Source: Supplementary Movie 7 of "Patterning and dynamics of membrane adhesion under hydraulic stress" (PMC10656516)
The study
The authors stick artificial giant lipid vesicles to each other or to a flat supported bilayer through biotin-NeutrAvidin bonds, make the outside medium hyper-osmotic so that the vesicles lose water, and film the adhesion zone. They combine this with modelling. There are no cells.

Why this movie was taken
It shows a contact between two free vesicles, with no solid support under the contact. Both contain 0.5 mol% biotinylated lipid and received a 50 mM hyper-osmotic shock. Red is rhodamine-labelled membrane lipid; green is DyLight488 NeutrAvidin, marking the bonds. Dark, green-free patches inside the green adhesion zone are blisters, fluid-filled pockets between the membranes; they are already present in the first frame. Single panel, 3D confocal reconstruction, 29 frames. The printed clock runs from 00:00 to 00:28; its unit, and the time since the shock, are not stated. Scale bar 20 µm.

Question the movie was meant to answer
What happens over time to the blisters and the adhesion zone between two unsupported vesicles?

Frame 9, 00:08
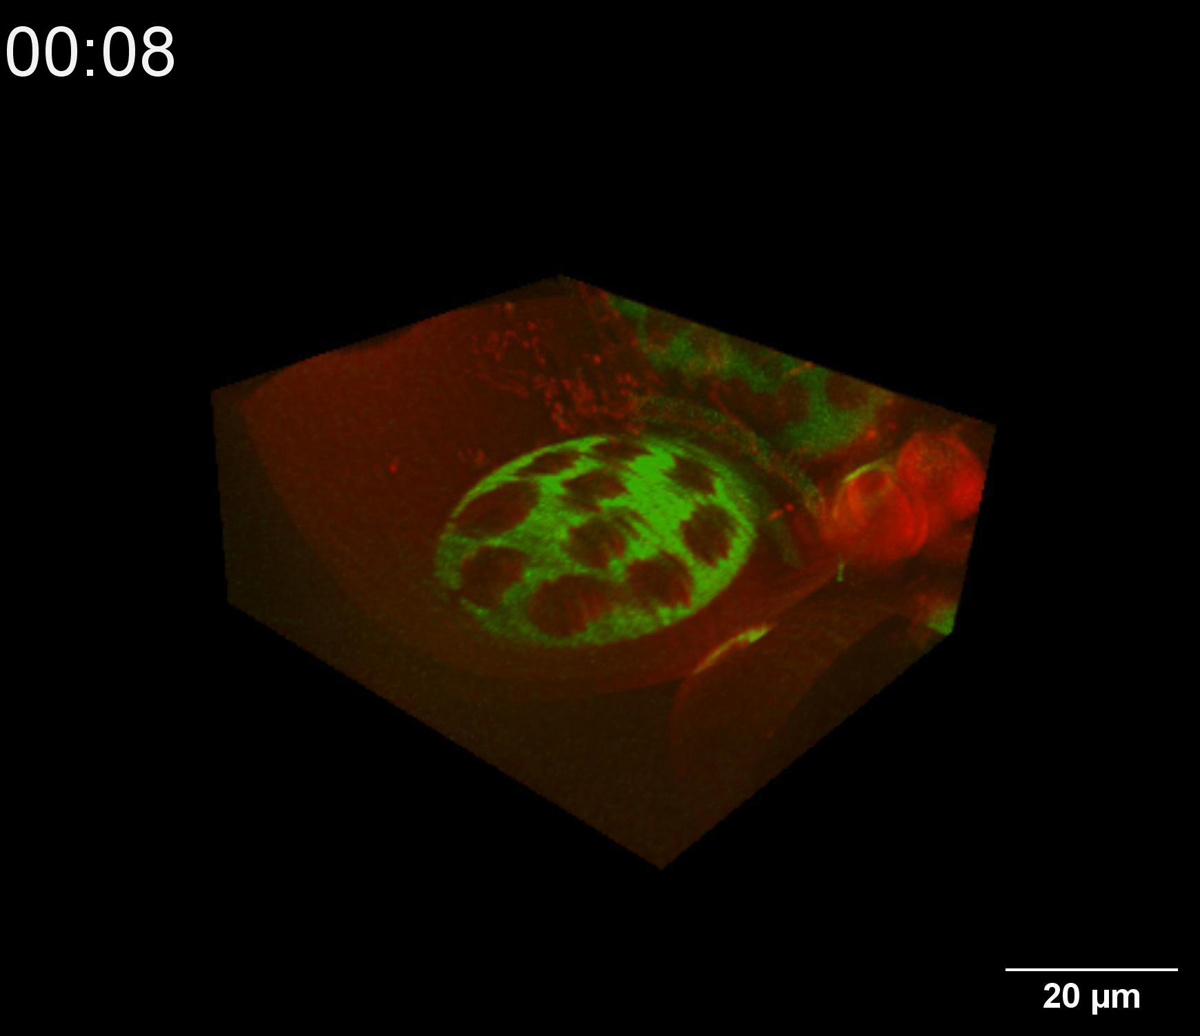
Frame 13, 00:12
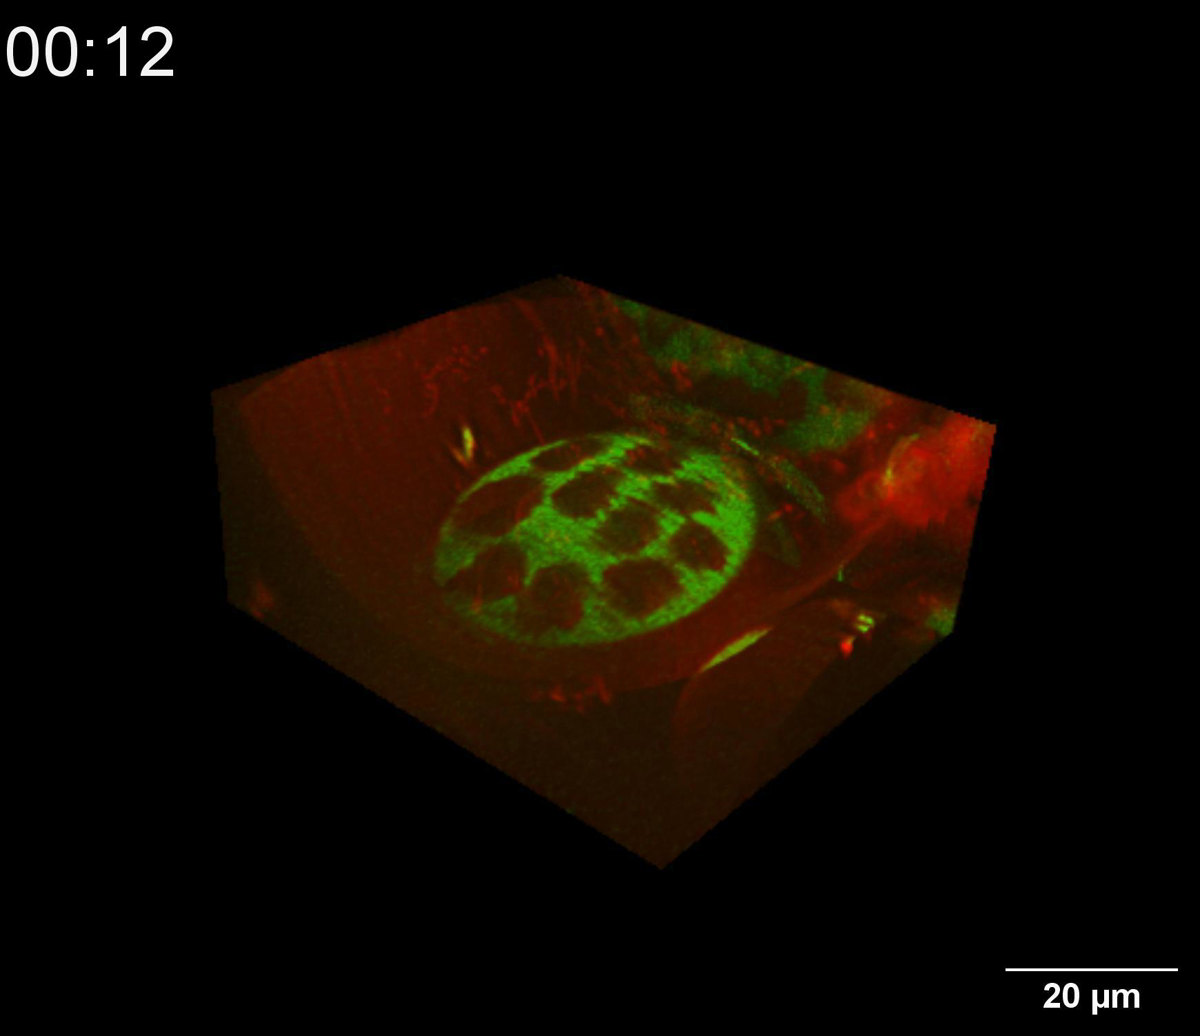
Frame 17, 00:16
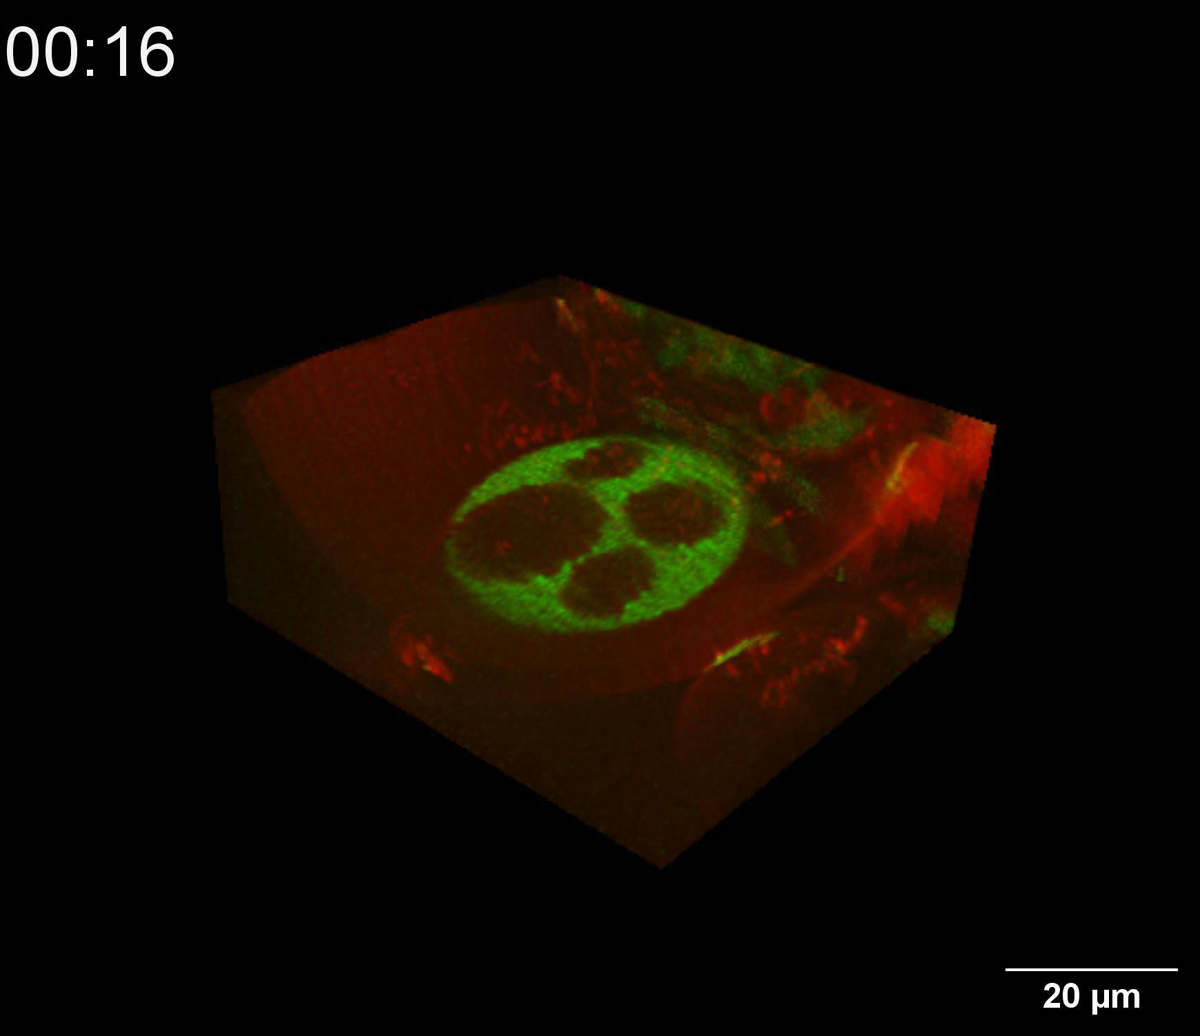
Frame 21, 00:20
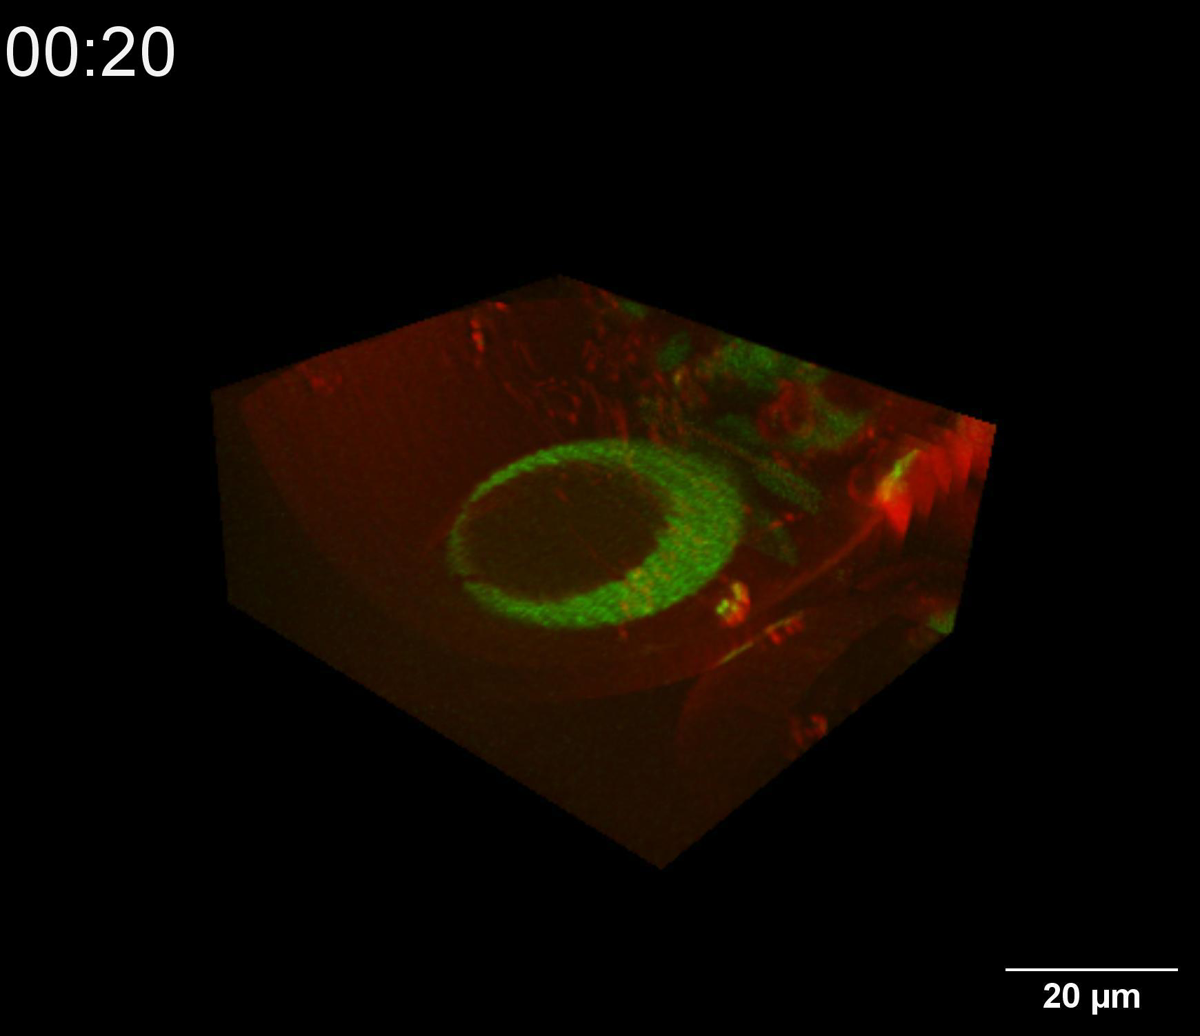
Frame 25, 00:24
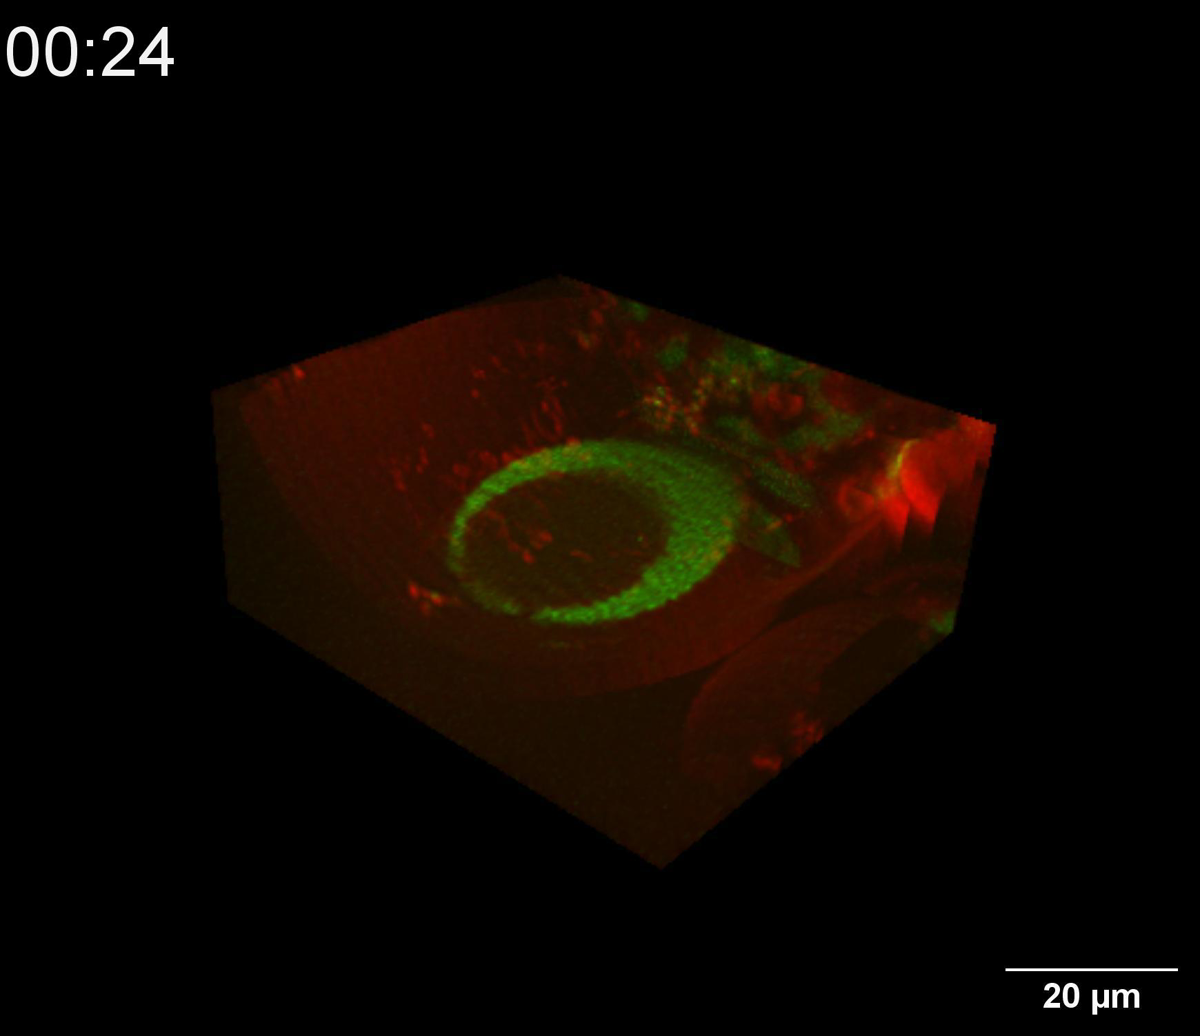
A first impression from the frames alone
Constant blister area through merging implies extra fluid or a flatter pocket. Seen: total projected blister area stays roughly similar while many pockets become one. Established geometry: domes that keep the same edge angle have volume scaling with radius cubed, so about ten equal pockets merging at constant area would need about three times the volume. Inference: either fluid enters during the fast cascade, by osmotic efflux or through a rim opening, or the single pocket is much flatter with a smaller edge angle. The second option would mean lower pressure or changed tension. Either is more informative than the area alone.

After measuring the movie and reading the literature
Merging membrane blisters keep their footprint, probably flattening
In one contact between two stuck artificial vesicles, about ten water pockets merge into one whose footprint stays much larger than simple merging would leave, and the paper's one side view shows that final pocket to be shallow, so flattening could explain it without extra water.

The test that would settle this, side sections of the same pockets before and after merging plus a soluble dye, cannot be run from the published files. What follows rests on one contact and one cascade.

Two vesicles stuck together hold about ten fluid pockets that drift, collide and end as one. The first reader noticed that total pocket area hardly changes and argued that the single pocket must hold more water or be flatter.

The area claim holds overall. Counts run 10, 9, 7, 5, 4, 1 over frames 13-18; frame 21 has 0.85 of the dark area of frame 13 and 0.98 of frame 14, against about 0.5 for equal volume at an equal edge angle. It is not true of every step: 3 of 5 merging steps keep or gain area, 2 of 5 lose 11-14%, one of them more than constant-angle fusion predicts. The cleanest step, four pockets to one, needs no guess about pairing: area changes 1.02-fold where 0.68 is predicted, and hand ellipses and major axes agree (0.97-1.02).

The paper prints a late side view. Matching Fig. 4e-i to the frames gives 20 s per frame, starting at 40 s, so its 420 s section corresponds to frame 20. That pocket is shallow: gap about 0.13 of its width, summed edge angle near 29 degrees. All five lenses measured in Fig. 1b, another GUV-GUV contact, are steeper (0.33-0.45; 74-97 degrees). The shape factor differs 2.2-4.2-fold, enough to absorb the 2.1-2.9-fold apparent excess volume. Flattening is therefore favoured and extra water is not required. This is inference: the comparison is another specimen under a stronger shock, and the printed section may be off-centre.

Pressure, tension and fluid exchange are untested. A rim notch is visible from frame 18, but that side was dim earlier and the 420 s section still shows bonds on both sides. By 520 s the left bonds are gone, which the authors call discharge. Pocket area stays steady through frames 18-29.

Elsewhere, one Movie 1 fusion kept about 95% of its footprint against 80-82% predicted, at one of three thresholds. Movies 4 and 8 gave no comparable merger in the frames sampled.

The source paper reports the coalescence and discharge and prints the flat section; I found no area or volume balance in what I read. The nearest other paper opened assumes a fixed contact angle and conserved mass at merging. What is left as new is the footprint measurement and its mismatch with constant-angle geometry, a modest new case of blister shape set by volume and excess area.

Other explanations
1. Osmotic water influx during the cascade (about 15% as main cause). For: vesicles deflate for minutes (paper text). Against: flatness can cover the geometric excess; 17-18 takes at most 20 s; area is steady over frames 18-29. No volume was measured.
2. Exchange through a rim opening (contributes: 30%; net inflow as main cause: 10%). For: the pocket reaches the left rim from about frame 15, a notch is visible from 18, green at 150-174 deg is mostly 5-47 against a ring median of 57-94, and the 520 s section lacks green on its left; authors: direct discharge. Against: that side is already dim before the cascade, the rim just beyond that arc is often normal (51-110), and the 420 s section still has green on both sides, so opening before frame 20 is not established. Direction of flow is unmeasured; the authors' reading is outflow.
3. Volume conserved at unchanged edge angle, area misjudged (about 5%): 17-19 would need a 32% loss; three measures give -3 to +2%.
4. Foreshortening artefact (about 5%): major axes give the same answer.

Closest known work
PMC10656516 (source; opened): same experiment; coalescence, discharge and a section of the flat pocket. Left over: the footprint measurement and its comparison with constant-angle geometry.
PMC8445475 (opened): lumen-coarsening theory; contact angle fixed by a tension ratio with constant tension; colliding lumens merge instantly with mass conserved. Same: merging pockets between membranes. Differs: here constant angle with constant volume does not fit the overall footprint; its lumens appear two-dimensional, so it is not a direct test.
PMC12550850 (abstract only): deflated adhered vesicles flatten to discs; not pockets inside a contact.
Ref. 13 of the source (not opened; only as cited): delamination shape set by interstitial volume, excess area and tension, the known kind this belongs to.

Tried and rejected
Global and local automatic thresholds failed on the dim left side; replaced by hand-seeded half-maximum segmentation. Individual pairings in 14-15, 15-16 and 16-17 are ambiguous at 20 s sampling, so totals and the 4-to-1 step carry the argument. Whole-field Movie 1 segmentation had an unstable patch mask and was discarded; simple boxes did not separate the pair. Absolute volumes rejected because scale bars disagree. An early opening of the rim as a shown fact was dropped: the left side is dim from before and the 420 s section is still bonded on both sides.

